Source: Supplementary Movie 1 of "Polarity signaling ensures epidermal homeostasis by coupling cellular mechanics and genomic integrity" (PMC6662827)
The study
The authors culture primary keratinocytes isolated from the epidermis of newborn mice, with or without the Par3 gene, and use live imaging, among other methods, to study cell mechanics and cell division. Some cultures receive drugs that alter actomyosin contractility (Calyculin A) or Rho activity (CN03).

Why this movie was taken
It is the control, vehicle-treated condition in a set of six movies comparing control and Par3-knockout cells given DMSO, Calyculin A or CN03. The cells here have Par3 and received DMSO only. They express the histone fusion H2B-GFP, which labels chromatin (shown in grey), so nuclei and chromosomes are visible but cell outlines are not. Before filming, calcium was raised for 24 h to induce cell-cell contacts; vehicle was added 1 h before imaging. Single panel, widefield microscope, 20x objective, one frame every 10 min; the printed clock runs from 0 to 790 min. Scale bar 50 µm.

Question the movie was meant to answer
How do the nuclei of control keratinocytes behave over time, and how does each cell division proceed and end?

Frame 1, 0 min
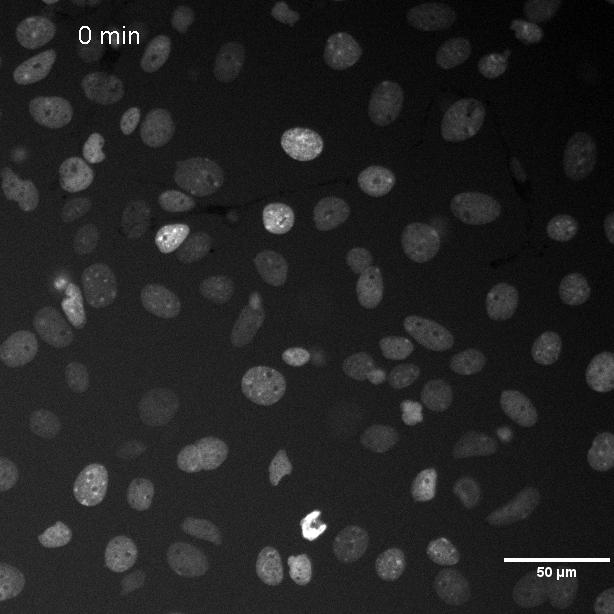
This is a sheet of mouse basal-type keratinocytes, seen only through chromatin carrying H2B-GFP. In earlier work, raised calcium lets cadherins engage, so neighbours build adherens junctions and desmosomes coupled to actomyosin, and differentiation and stratification begin. Par3 is a polarity scaffold at such contacts. Contractility matters for division too: a cell rounds up, its cortex stiffens to support the spindle, and a RhoA-driven ring splits it after the chromosomes separate. With Par3 present and only DMSO added, these cells set the baseline for nuclear behaviour and mitosis.

At the start nearly all cells are in interphase, their smooth oval nuclei showing dark nucleoli and, in many, the bright heterochromatin clusters (chromocentres) typical of mouse cells. Two brighter nuclei in the upper central part of the sheet, the upper one coarsely grained, could be starting to condense for prophase, or may simply express more reporter. In the lower part of the sheet, one cell has compacted its chromatin into a very bright, broken ring, consistent with prometaphase chromosomes around a spindle, though a dying cell could look similar. Several small, angular or lobed nuclei probably belong to squeezed, differentiating or unhealthy cells. Some nuclei touch or overlap, suggesting crowding, layering or binucleate cells, which cannot be distinguished without cell outlines. Two small dim nuclei lie beside dark bodies with long thin branches; these are probably dendritic, pigmented melanocytes carried over from the epidermis, not keratinocytes.

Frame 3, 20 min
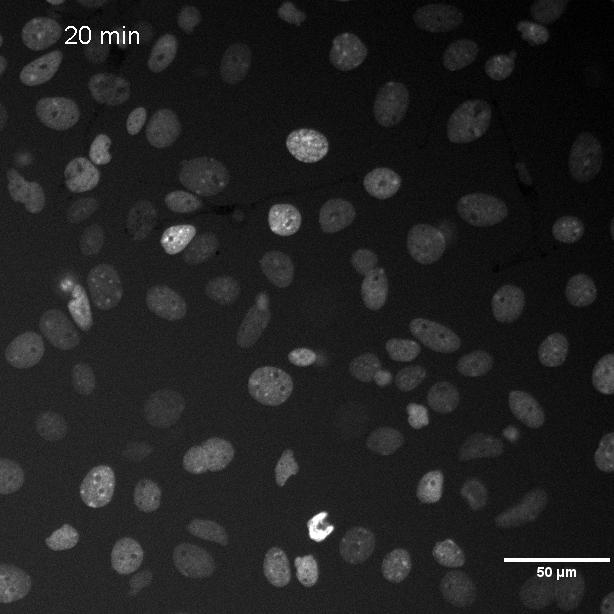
The sheet stays almost entirely in interphase. Neighbouring nuclei keep their shapes, nucleoli and relative positions, and the shift they all share is stage drift, not migration.

The one cell with compacted chromatin still holds it in a bright, open ring at 10 and 20 min, with no tight metaphase plate and no separated daughter sets. If this is prometaphase, chromosomes are probably still arranged around the spindle while kinetochores gain stable microtubule attachments. In other cells, unattached kinetochores keep the spindle checkpoint active, which restrains the anaphase-promoting complex and so protects cohesin and cyclin B. Twenty minutes without anaphase fits a normal or somewhat slow mitosis, but so little rearrangement also keeps a dying, condensed nucleus possible.

Of the two bright nuclei higher in the sheet, the upper one keeps its smooth outline but its chromatin grows slightly coarser, its grain contrast rising about a fifth in 20 min, while the lower one, with clear nucleoli and chromocentres, does not change. Slow early prophase is therefore plausible in the upper cell; the lower one more likely just expresses much H2B-GFP.

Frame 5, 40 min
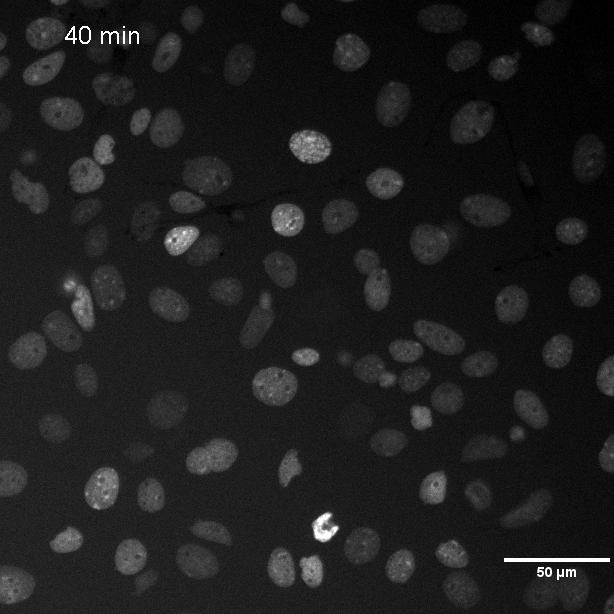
The sheet remains in interphase, and the one cell with compacted chromatin still has not divided. Its chromatin keeps the same bright, open horseshoe through 40 min, with only small changes along its edge, no metaphase plate and no separating daughter sets. In other cultured mammalian cells, prometaphase chromosomes usually align within tens of minutes, so a shape held this long points to delayed alignment under an active spindle checkpoint, or to a dying cell with stably condensed chromatin. Dispersal into fragments would favour death; a plate followed by separation would confirm mitosis.

The coarsely grained nucleus in the upper central sheet still has a smooth oval outline. Its grain stays slightly coarser than at the start but does not sharpen further between 20 and 40 min, so early prophase remains plausible but unproven.

A faint, out-of-focus body beside a small bright nucleus near the middle shifts about 10 µm away between 20 and 30 min, then stays put. Its neighbours hold their places, so it is probably a loosely attached shed cell or chromatin fragment above the layer, not a daughter nucleus.

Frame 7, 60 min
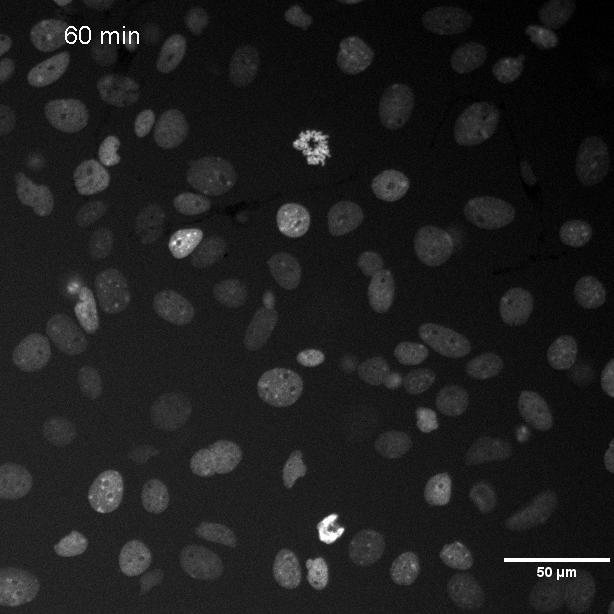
The strongly labelled cell in the upper central sheet has entered mitosis. Its chromatin resolves into thicker threads inside a still-smooth oval at 50 min. By 60 min the outline is gone and separate chromosomes form a rosette, arms pointing outward around a clear centre. The slow coarsening since the start was therefore prophase condensation, which ended in a rapid last step.

Condensin and mitotic kinases probably compacted the chromosomes, then Cdk1-driven lamina disassembly opened the envelope within this one 10-min step. In other cells, an early prometaphase rosette forms as kinetochores attach to the sides of spindle microtubules and dynein pulls them toward the poles, while motors on the arms push outward [PMC5832872]. The open centre suggests we look roughly along the spindle axis, though the spindle is unlabelled and may still turn.

This cell changed within 10 min, whereas the lower cell keeps its smooth, solid horseshoe without distinct arms. That favours a dying, condensed nucleus, with prolonged arrest still possible. The other nuclei remain in interphase.

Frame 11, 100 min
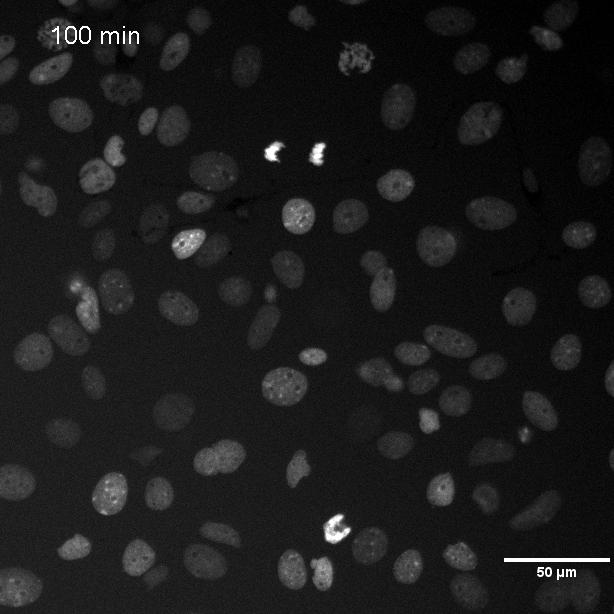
The mitotic cell has aligned and separated its chromosomes within 40 min. Its rosette gathers into a bent mass at 70 min, a nearly straight band with some bulging chromatin at 80 min and a compact plate at 90 min. By 100 min two compact daughter sets lie about 20 µm apart. In other cells, stable kinetochore attachment silences the checkpoint, the anaphase-promoting complex triggers cohesin cleavage, and spindle elongation adds to the separation. Envelope loss to anaphase took roughly 30-50 min. The ring-to-plate change suggests the spindle turned, and both sets now lie in the plane of the sheet. Furrowing cannot be seen with a chromatin marker, so completed cytokinesis is unproven.

A second cell nearby, toward the upper edge, coarsens and by 100 min has lost its smooth outline, its chromosomes now separate clumps: early prometaphase. Another, at the upper left, has turned thread-like, probably prophase.

The lower cell's horseshoe is still unresolved after 100 min, strengthening the dying-cell reading, though arrest remains possible.

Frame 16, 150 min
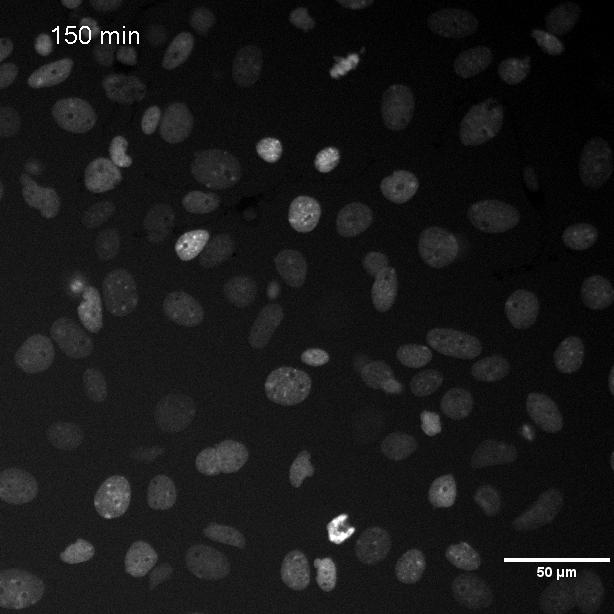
The first dividing cell has left mitosis, and its two daughters are rebuilding interphase nuclei. Their jagged chromosome sets become compact and smooth-edged by 110 min, then round up, swell and dim through 150 min as the chromatin spreads out. In other cells, falling Cdk1 activity and phosphatases let envelopes re-form and nuclear import drive this swelling. The daughters move from about 20 to 27 µm apart, mostly early, consistent with late spindle elongation and then daughters respreading. Cytokinesis is likely but unseen.

The thread-like upper-left cell completes chromosome separation in the same interval. Its chromosomes are a compact mass at 110 min and a plate at 120 min, and two bright sets face each other on either side of the old plate by 130 min, then dim and round by 150 min. Plate formation and anaphase thus took at most about 30 min after the thread stage, faster than the first cell.

The second cell gathers most of its chromosomes into an oblique plate by 130 min, but a few bodies remain detached on both sides, and at 150 min one still lies beyond the end of the plate. It is at least 50 min past envelope breakdown, so such stragglers are probably keeping the checkpoint active; chromosomes left near a pole align late in other cells [PMC9101661].

The lower horseshoe remains unchanged, further favouring death.

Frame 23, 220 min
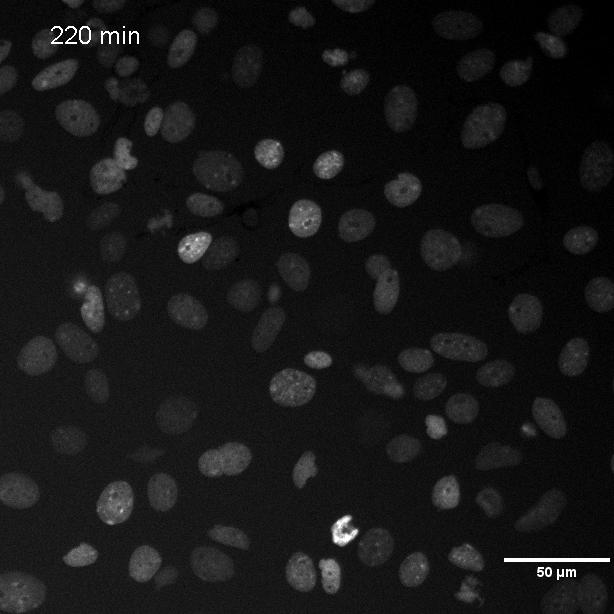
The second dividing cell has separated its chromosomes, though not cleanly, and two more cells have entered mitosis. Its plate splits into two parallel daughter sets by 160 min, so envelope loss to anaphase took about 50-70 min, slower than the first cell. One small chromatin body stays beside the upper set and a second lies between the two sets from 160 min onward, as expected if the stragglers were not pulled in with the rest. In other cells, unaligned or lagging chromosomes can be enclosed separately as micronuclei, which these bodies may become. The daughters round up and dim, the upper one notched and lobed. They hold about 15 µm apart until 200 min, then start to approach each other, reaching about 14 µm by 220 min.

A weakly labelled cell left of centre coarsens, loses its outline by 210 min as a rosette of clumps, and by 220 min gathers them into a ragged band, probably congression toward a plate. Near the lower right edge, another nucleus is granular but intact at 210 min and a jagged cluster with stray pieces at 220 min: prometaphase.

The first daughters keep decondensing, and the upper-left pair has enlarged and dimmed. The horseshoe is unchanged.

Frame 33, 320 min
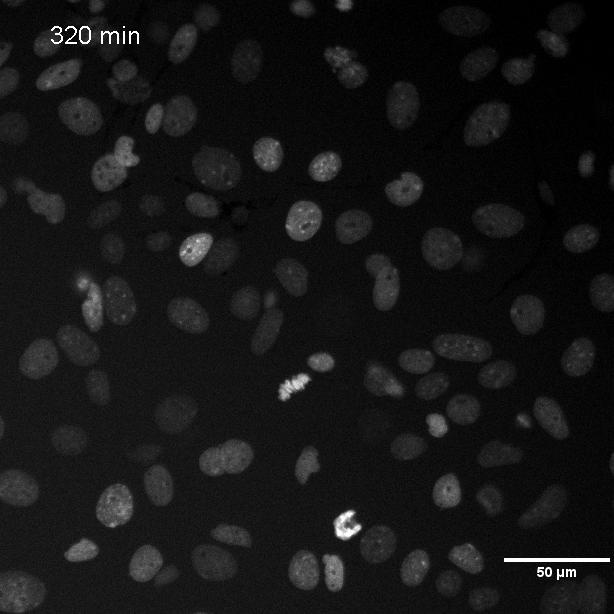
Mitosis is now frequent in this control sheet: three cells separate their chromosomes in view, a fourth probably does so at the upper left edge, and a fifth is at metaphase. The weakly labelled cell left of centre and the cell near the lower right edge both form plates by 230-240 min and split by 250 min. Their paired nuclei have since rounded and decondensed, settling about 17-18 µm apart.

A right-edge cell loses its outline by 250 min, forms a plate by 270 min that then turns, and splits by 300 min, so envelope loss to anaphase took about 40-60 min. One daughter set is cut by the frame. At the upper left edge, a partly cut nucleus turns thread-like at 230 min and forms a bright bar at 240 min; one small, rounding nucleus is left in view, probably a daughter.

The coarse-grained central nucleus condenses into threads by 270 min, loses its envelope by 290 min with its chromosomes scattered, and forms a ragged plate by 300 min. Microtubule capture and motors probably drive this fast congression. The plate is unsplit at 320 min, so sister cohesion probably still holds. A nucleus cut by the upper edge also condenses from 290 min into a bright compact mass.

The second divider's daughter nuclei have closed from about 14 to 9 µm and now touch, and the upper stays lobed beside its small chromatin body, suggesting imperfect segregation. Close respreading or failed cytokinesis could explain the approach. The horseshoe persists.

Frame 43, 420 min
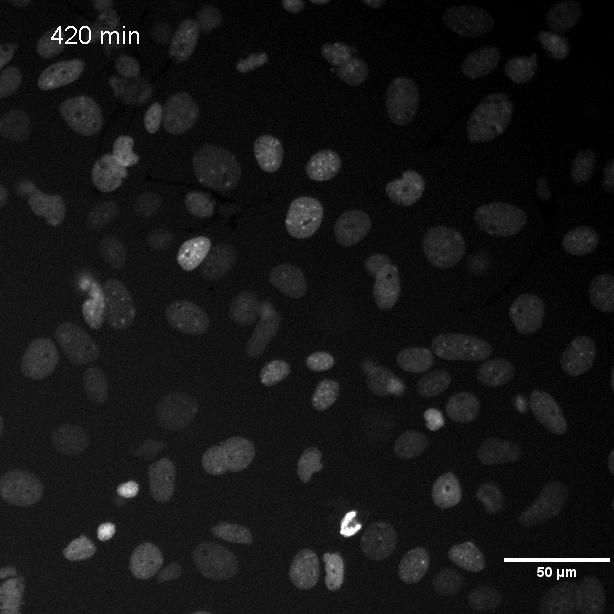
The sheet keeps dividing. The central metaphase cell passes anaphase by 330 min, about 30-50 min after envelope loss; its compact daughter nuclei then swell and decondense, moving from about 20 to 26 µm apart. The large nucleus toward the lower left turns thread-like by 350-360 min, loses its envelope by 370 min, forms a thick plate by 390 min and shows two daughter sets about 23 µm apart at 410 min. They moved apart at right angles to the plate, as expected for a bipolar spindle, again with 30-50 min from envelope loss to anaphase. The partly cut cell at the upper edge also splits, its compact mass giving two separating bodies at 340-350 min.

Near the upper edge, a dim nucleus condenses into granules within its outline at 390 min, clumps by 400 min and forms a plate by 410-420 min. The bottom-left corner nucleus has become jagged with an outlying piece by 420 min, probably prometaphase. The right-edge pair has enlarged and dimmed, as after division.

The horseshoe narrows to a crescent without producing daughters, consistent with a dying cell, though rotation could contribute. The second divider's daughters stay close, about 8 µm apart, and irregular, so failed cytokinesis remains possible.

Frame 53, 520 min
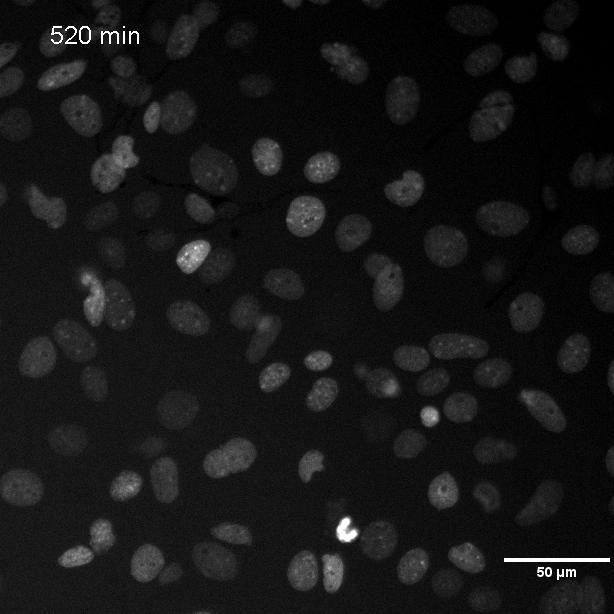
The sheet has moved from dividing to rebuilding nuclei, with no clear new mitotic entry. The cell near the upper edge splits its plate at 430 min into two parallel sets 18 µm apart, 20-40 min after its outline was lost. They lie on either side of the old plate, as expected if the spindle pulled sister chromatids apart at right angles to it, then swell, dim and move to about 24 µm apart.

The lower-left daughters swell and dim mostly by 440-450 min, then change slowly and end about 24 µm apart, up from 22 µm. This probably reflects rapid envelope reassembly and nuclear import, with respreading of the two cells adding distance. The bottom-left mitotic cell stays jagged as it leaves the frame, so its outcome is unknown.

The right-edge daughters, about 14-15 µm apart until 460 min, close in and touch by 520 min, more than 200 min after their anaphase. The second divider's irregular daughters also still touch, so failed cytokinesis or close packing of separate cells remains possible for both.

The horseshoe has thickened into a compact C without segregating, and a small bright nucleus right of centre has rounded into a dense ball; both fit dying, pyknotic cells. A dark line now crosses a large upper-right nucleus; it continues outside the nucleus as a thin process of the dark branched cell, so it is that process passing over or under it, not a fold or division.

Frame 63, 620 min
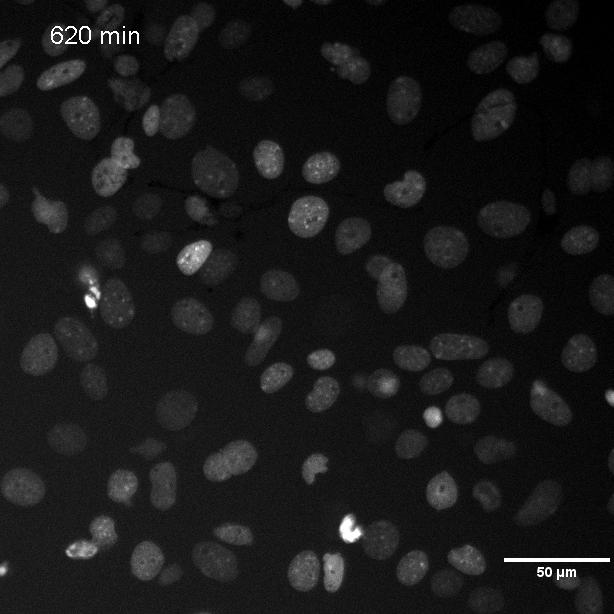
The sheet now shows both cell death and division. The irregular nucleus near the left edge, still elongated at 520 min, turns grainy by 570 min, breaks into coarse clumps with gaps by 590-600 min and collapses into a few very bright fragments by 620 min. It forms no plate or equal daughter sets, so apoptosis is more likely than mitosis; caspase-activated nucleases and lamin cleavage probably drive the collapse.

Near the lower right corner, a large dim nucleus loses its outline by 570 min, forms a thick band by 580-590 min and two parallel daughter sets by 600 min. Alignment and anaphase therefore took about 20-40 min, close to the first divider. One daughter is visible at 620 min; its sister has probably left the frame. A cell cut by the right edge also divides: its chromatin compacts by 570 min, turns jagged by 580 min and splits into two sets at 610 min, one of them barely in view.

A bottom-left nucleus shrinks and brightens along its rim, perhaps early death. At the bottom-left edge, a small, dense, round chromatin body comes into view, more like a condensed corpse than a mitotic figure. The horseshoe persists, and the second divider's daughters still touch.

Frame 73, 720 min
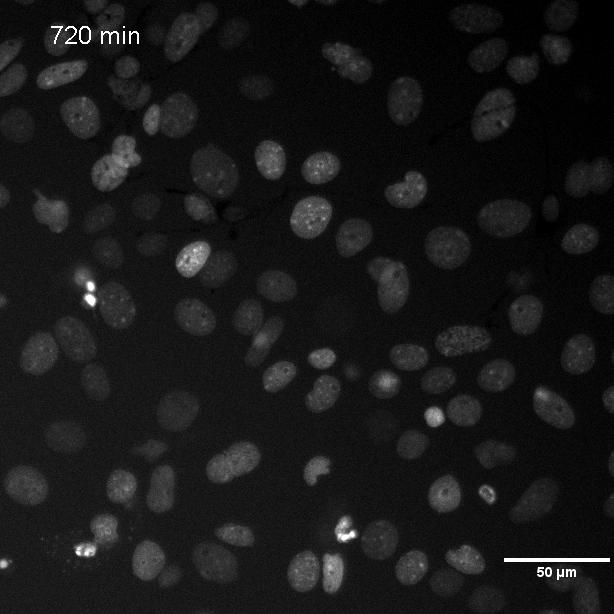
Cell death dominates this interval, while one cell prepares to divide. In the lower right, a dim, bean-shaped nucleus gathers chromatin at its rim by 650 min, then shrinks from about 14 to 10 µm long while brightening about threefold, ending as a small bright ring at 720 min. Rim condensation followed by collapse is typical of early apoptosis in other cells, probably through caspases acting on lamins and chromatin. The left-edge fragments round into two dense balls, and the bottom-left nucleus contracts into bright clumps with faint specks around it, probably released apoptotic chromatin. The old horseshoe now dims and breaks into uneven pieces without separating chromosomes, the outcome expected of a dying cell rather than an arrested one.

The elongated nucleus right of centre coarsens slowly, clearly granular by 690-720 min within an intact outline: probably prophase, with condensin compacting chromosomes before envelope breakdown. The right-edge cell has left mitosis: its daughter rounds, swells and dims from 630 min on, and part of a second nucleus appears farther up the edge, probably its sister. The second divider's daughters still touch.

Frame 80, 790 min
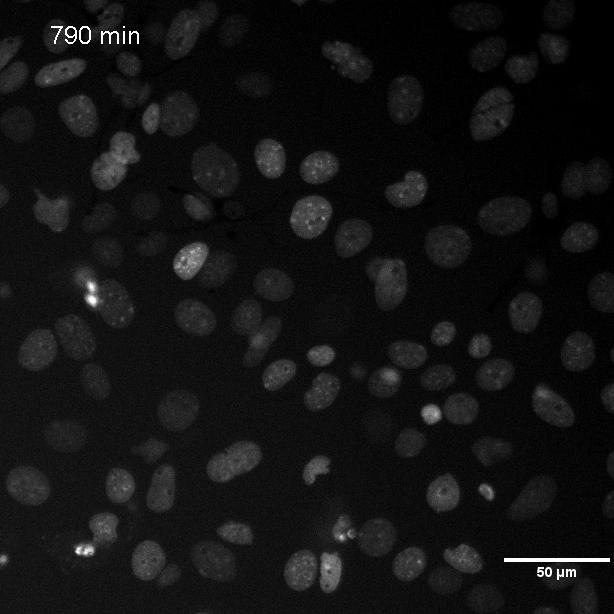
The elongated cell right of centre confirms its prophase by dividing in the last hour. Its nucleus rounds up at 730 min, with condensed threads still inside a smooth outline; a compact plate stands at 740 and 750 min, and two compact sets lie about 22 µm apart, at right angles to it, by 760 min. After slow condensation, envelope loss to anaphase took only about 10-30 min, so the checkpoint was probably satisfied quickly. The daughters swell and dim within 10 min, probably as envelopes re-form and import resumes, then settle about 18 µm apart. This small approach may reflect relaxation after anaphase; the nuclei stay separate, though cytokinesis is unseen.

The old horseshoe dims into rounded fragments, and the small bright ring in the lower right fills into a dense oval, consistent with advancing apoptosis and pyknosis.

Across the movie, most followed divisions aligned, segregated into two similar sets and rebuilt separated nuclei. Two pairs end in contact, each after a clear separation: the second divider's lobed daughters beside small chromatin bodies, and the smooth right-edge pair, both about 8 µm apart between centres. Binucleation remains possible for them, but so do two closely packed cells.

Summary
Calcium-treated control keratinocytes mostly stay in interphase in a stable sheet, while individual cells divide or die. Most nuclei keep their outline and chromocentres; once stage drift is removed, followed nuclei move only about 4 µm (median) in 13 h. In mitosis, condensed chromosomes lose their envelope, gather into a plate and split toward two poles, probably once kinetochore attachment silences the checkpoint. The first divider forms a rosette at 60 min and separates by 100 min. Twelve more separations follow: by 130, 160, 250 (two), 300, 330, 340, 410, 430, 600, 610 and 760 min, some cut by the frame. A further edge cell probably divides at about 250 min, and one leaves the frame in mitosis. Envelope loss to anaphase takes roughly 20-50 min in most followed cells, with extremes of 10-30 and 50-70 min. Daughter nuclei round, swell and dim, consistent with envelope reassembly and decondensation.

The horseshoe I first read as possible prometaphase never segregates and fragments after 620 min, so that cell was almost certainly dying. Several other nuclei shrink or fragment, especially after 570 min, probably by apoptosis.

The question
The movie answers this partly. Nuclear behaviour and chromosome segregation are clear: most nuclei change little, and most followed mitoses produce two similar, separate nuclei. The first divider shows this best (60 to 100 min, with its daughters separate at 220, 520 and 790 min); the central cell, intact at 220 min and a separated pair at 520 and 790 min, agrees.

Two pairs differ, and both separate before they touch. The second divider's daughters hold about 15 µm apart from 160 to 200 min, then close to 8-9 µm by 320 min and stay in contact. The right-edge cell, which splits at 300 min, keeps its daughters about 14-15 µm apart until 460 min, and they touch from about 520 min. Late regression of an incomplete furrow or close packing of two separate cells would both fit. Without cell outlines, neither cytokinesis nor binucleation can be established, and rates need comparison with the knockout.

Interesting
Misaligned chromosomes precede abnormal daughters. The second divider, the slowest from envelope loss to anaphase, leaves chromosomes outside its plate at 110-150 min, then yields lobed, touching nuclei beside small chromatin bodies. In other cells, unaligned chromosomes can end in micronuclei [PMC9101661]. But the right-edge pair came to touch without visible stragglers, so missegregation is not needed for contact. Confidence is moderate for missegregation, low for binucleation. Membrane, tubulin and centromere labels with faster imaging would test it.

Interphase nuclei can deform lastingly. A smooth oval nucleus right of the first divider (60 min) is notched by 220 min and kidney-shaped at 790 min. Actomyosin or a neighbour may press on it, or its lamina may be weak; the notch is certain, its cause is not. Actin and lamin labels with confocal stacks and myosin inhibition would help. The line across the large upper-right nucleus is different: it continues beyond the nucleus as a thin process of a dark, branched cell, probably a melanocyte, so it is an overlap and not a fold. A pigment or melanocyte marker would confirm that identity.

Death has two tempos. The horseshoe stays condensed for over 600 min, whereas the left-edge nucleus collapses within about 50 min. Different death programmes or a persistent corpse could explain this (low confidence); caspase and membrane-integrity reporters would distinguish them.

